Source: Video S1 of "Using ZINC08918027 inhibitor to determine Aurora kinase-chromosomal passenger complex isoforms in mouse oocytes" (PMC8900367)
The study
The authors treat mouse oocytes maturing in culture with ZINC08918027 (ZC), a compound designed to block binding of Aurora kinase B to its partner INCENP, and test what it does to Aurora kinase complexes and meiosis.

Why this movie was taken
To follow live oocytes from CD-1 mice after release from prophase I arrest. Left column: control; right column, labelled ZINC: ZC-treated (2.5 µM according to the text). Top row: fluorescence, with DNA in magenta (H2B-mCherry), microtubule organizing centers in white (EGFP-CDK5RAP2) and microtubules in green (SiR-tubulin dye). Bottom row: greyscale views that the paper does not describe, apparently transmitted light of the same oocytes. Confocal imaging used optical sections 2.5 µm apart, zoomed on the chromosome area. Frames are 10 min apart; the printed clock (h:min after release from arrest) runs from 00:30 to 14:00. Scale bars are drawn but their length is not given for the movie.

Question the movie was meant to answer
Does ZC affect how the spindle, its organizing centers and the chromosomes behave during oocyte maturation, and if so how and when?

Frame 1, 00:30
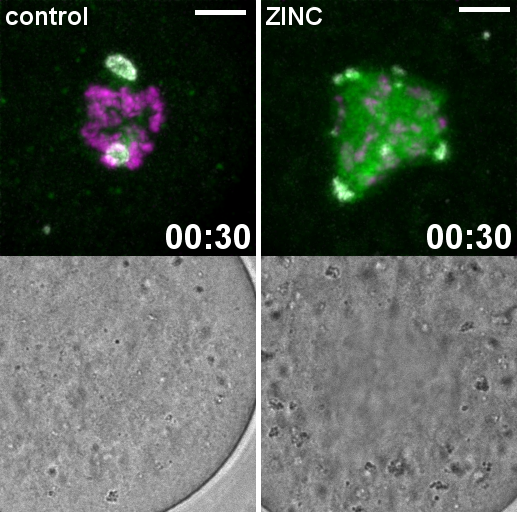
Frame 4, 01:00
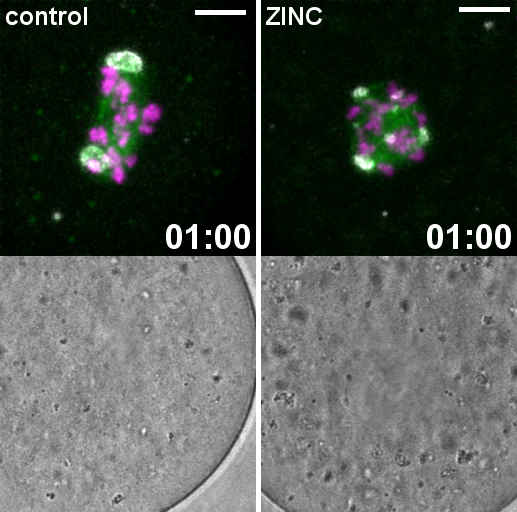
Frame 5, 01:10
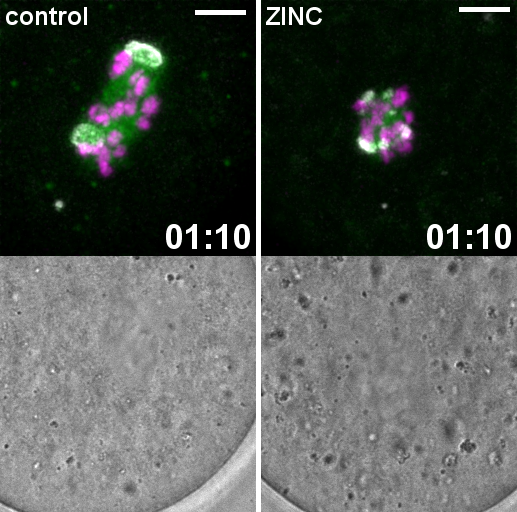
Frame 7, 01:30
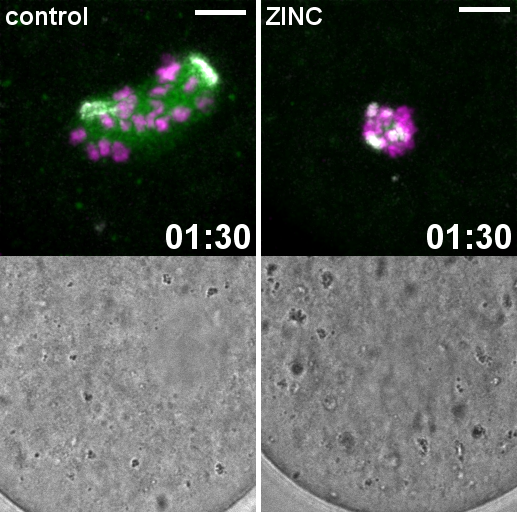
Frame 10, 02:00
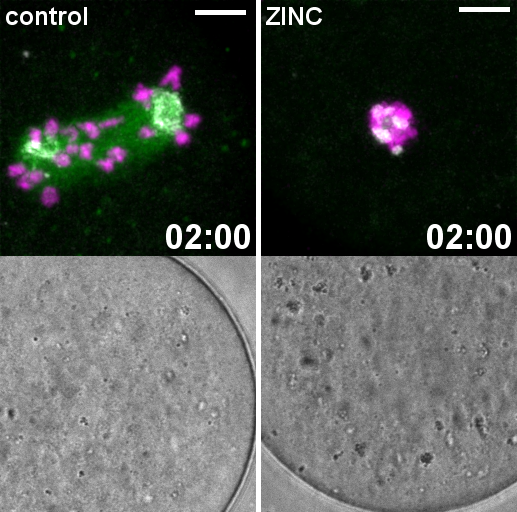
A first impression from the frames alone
ZC oocyte builds a large multipolar-looking microtubule array, then loses it within about 50 min. The treated oocyte is not blocked from the start. At 00:30 it has an angular SiR-tubulin mass with CDK5RAP2 foci at its corners. By 01:10 the mass is reduced to remnants, and the MTOCs and bivalents have moved inward with it. A failure of nucleation alone would give a slow or absent array, not loss of an existing one, so microtubule maintenance or anchorage probably failed. Mouse oocytes with reduced Aurora activity usually keep some spindle, so near-total loss suggests broader kinase inhibition, a direct effect on microtubules or acute toxicity. Only one oocyte per condition is shown.

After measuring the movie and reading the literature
Drug-treated egg's early microtubule cage shrinks inward
In the one drug-treated mouse oocyte shown, a large many-cornered microtubule array present at the first frame shrinks and fades within about 50 minutes into a small ball of chromosomes that still holds some microtubules, an outcome the paper already shows and mentions.

What cannot be settled comes first. Only one treated and one control oocyte are shown, no other movie exists, and no test here can tell Aurora inhibition from an off-target effect of the compound on microtubules. The cause is therefore untested.

What is seen, in 1 of 1 treated oocyte and 0 of 1 control: at the first frame the treated oocyte holds a broad, angular microtubule array with MTOC foci at its corners and a concave side, a shape that suggests polymer under tension (inference). Over 50 minutes the array, bivalents and MTOCs draw inward together. Area falls about fourfold, DNA radius about twofold, and an upper-bound estimate of tubulin signal about 91%. Control tubulin rises over the same frames. DNA and MTOC signals brighten and no frames repeat. Defocus and bleaching are not the main cause, though falling background in the treated panel may add a little.

'Near-total loss' is overstated. Clean gaps between chromosomes dim by only 26% to 01:10 while they shrink. Fig. 2's separate channel shows a compact tubulin patch through 01:40 and faintly at 08:20, and example fixed oocytes in 2 uM ZC have tubulin inside the chromosome ball. The event is collapse with substantial net microtubule loss and a remnant.

Early death is an unlikely cause: cytoplasmic granules keep moving through frame 9 and stand still only by frame 54 (09:20), about 8 hours later. The absence of tubulin at 14:00 may reflect that late failure.

The first reader's step from 'an existing array was lost' to 'maintenance or holding-apart failed' is reasonable. Broad kinase inhibition, direct action on microtubules and sublethal toxicity remain guesses. Lower Aurora A and C activity, monopolar Aurka-knockout oocytes and the monoaster after KIF11 inhibition fit loss of outward force. Against this, knockout oocytes mostly keep their spindle configuration and monastrol does not significantly reduce early microtubule volume. The two oocytes also differ in stage at 00:30, so no claim of premature assembly is safe.

The source paper reports the outcome: its text describes disappearance of microtubule signal, converging MTOCs and a chromosome ring, and Fig. 2 shows this same oocyte. Left unsaid are the multipolar start, the pace, and the residual tubulin in its own figures: a small refinement of a published result.

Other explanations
1. Direct microtubule or other off-target effect of ZC (0.3, untested). For: tubulin loss exceeds the single-pathway phenotypes read. Against: a large array exists at the first frame, apparently in drug; tubulin bundles remain at Met I in 2 uM; low-dose nocodazole is stated not to give monopolar spindles.
2. Oocyte death causing the 00:30-01:20 collapse (0.05). Tested: granule pattern between successive frames correlates at only 0.06-0.21 in frames 1-9, so granules keep moving (control 0.03-0.10). In ZC it jumps to 0.91 at frame 54 (09:20), from 0.17 at frame 45, and mostly stays 0.7-0.9; control stays below 0.17. Movement therefore stops about 8 h after the collapse. Sublethal toxicity is not excluded. This later standstill suggests the absence of tubulin at 14:00 may reflect death, not ZC's early effect.
3. Bleaching, dye loss or focus as the main cause (0.05). Against: MTOCs and DNA move, DNA brightens, control SiR rises. For a minor part: ZC background falls 19 to 11.
4. Overlay hides residual tubulin: true for the 'near-total' wording (0.9), not for the shrinkage.
5. Soluble tubulin in the nuclear space (0.03). Against: concave edge with MTOCs at corners.
6. Stage mismatch: the control has little tubulin at 00:30. It bars claims of early or excessive assembly but does not explain the later collapse.

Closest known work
Nearest: PMC8900367 (the source, opened) - same oocyte and event. Left as new: only the measured pace and the point that residual tubulin remains.
PMC8102010 (opened): Aurka-knockout oocytes filmed with the same three markers; monopolar or short spindles, small persistent microtubule ball. Differs: 1-2 unfragmented MTOCs, spindle mostly retained, no reported loss of a large array.
PMC4501430 (opened): KIF11 inhibition merges MTOCs at the centre of a monoaster after envelope breakdown. Same inward MTOC movement; different drug; passages read do not report loss of the microtubule mass.
PMC12457643 (opened): KIF11 insufficiency gives smaller spindle volume; monastrol does not significantly.
PMC4319955 (opened): PLK1 inhibition gives a smaller microtubule ball and delayed elongation.
PMC11461192 (opened): triple Aurora-knockout oocytes arrest in Met I with severe misalignment; passages read do not describe loss of an early array.
PMC4248066 (opened): blocks Aurora B-INCENP binding with IN-box fragments in HeLa cells; my search terms found no mention of ZINC08918027.

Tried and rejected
Exact unmixing of SiR: impossible, red equals blue. Automated MTOC counts: rejected, DNA under green is picked up as spots (20 in frame 1). The looser gap measure (99.5 to 71 by 01:20) included MTOC and DNA signal and is replaced by the strict one. My earlier dating of late cytoplasm change by eye (frames 57-60) is revised: granules stop moving already by frame 54, though the coarse texture appears later. Searches for the same collapse gave no direct match; this is not proof of absence. PMC5087654 (haspin and Aurora C effects on MTOCs) could not be read.

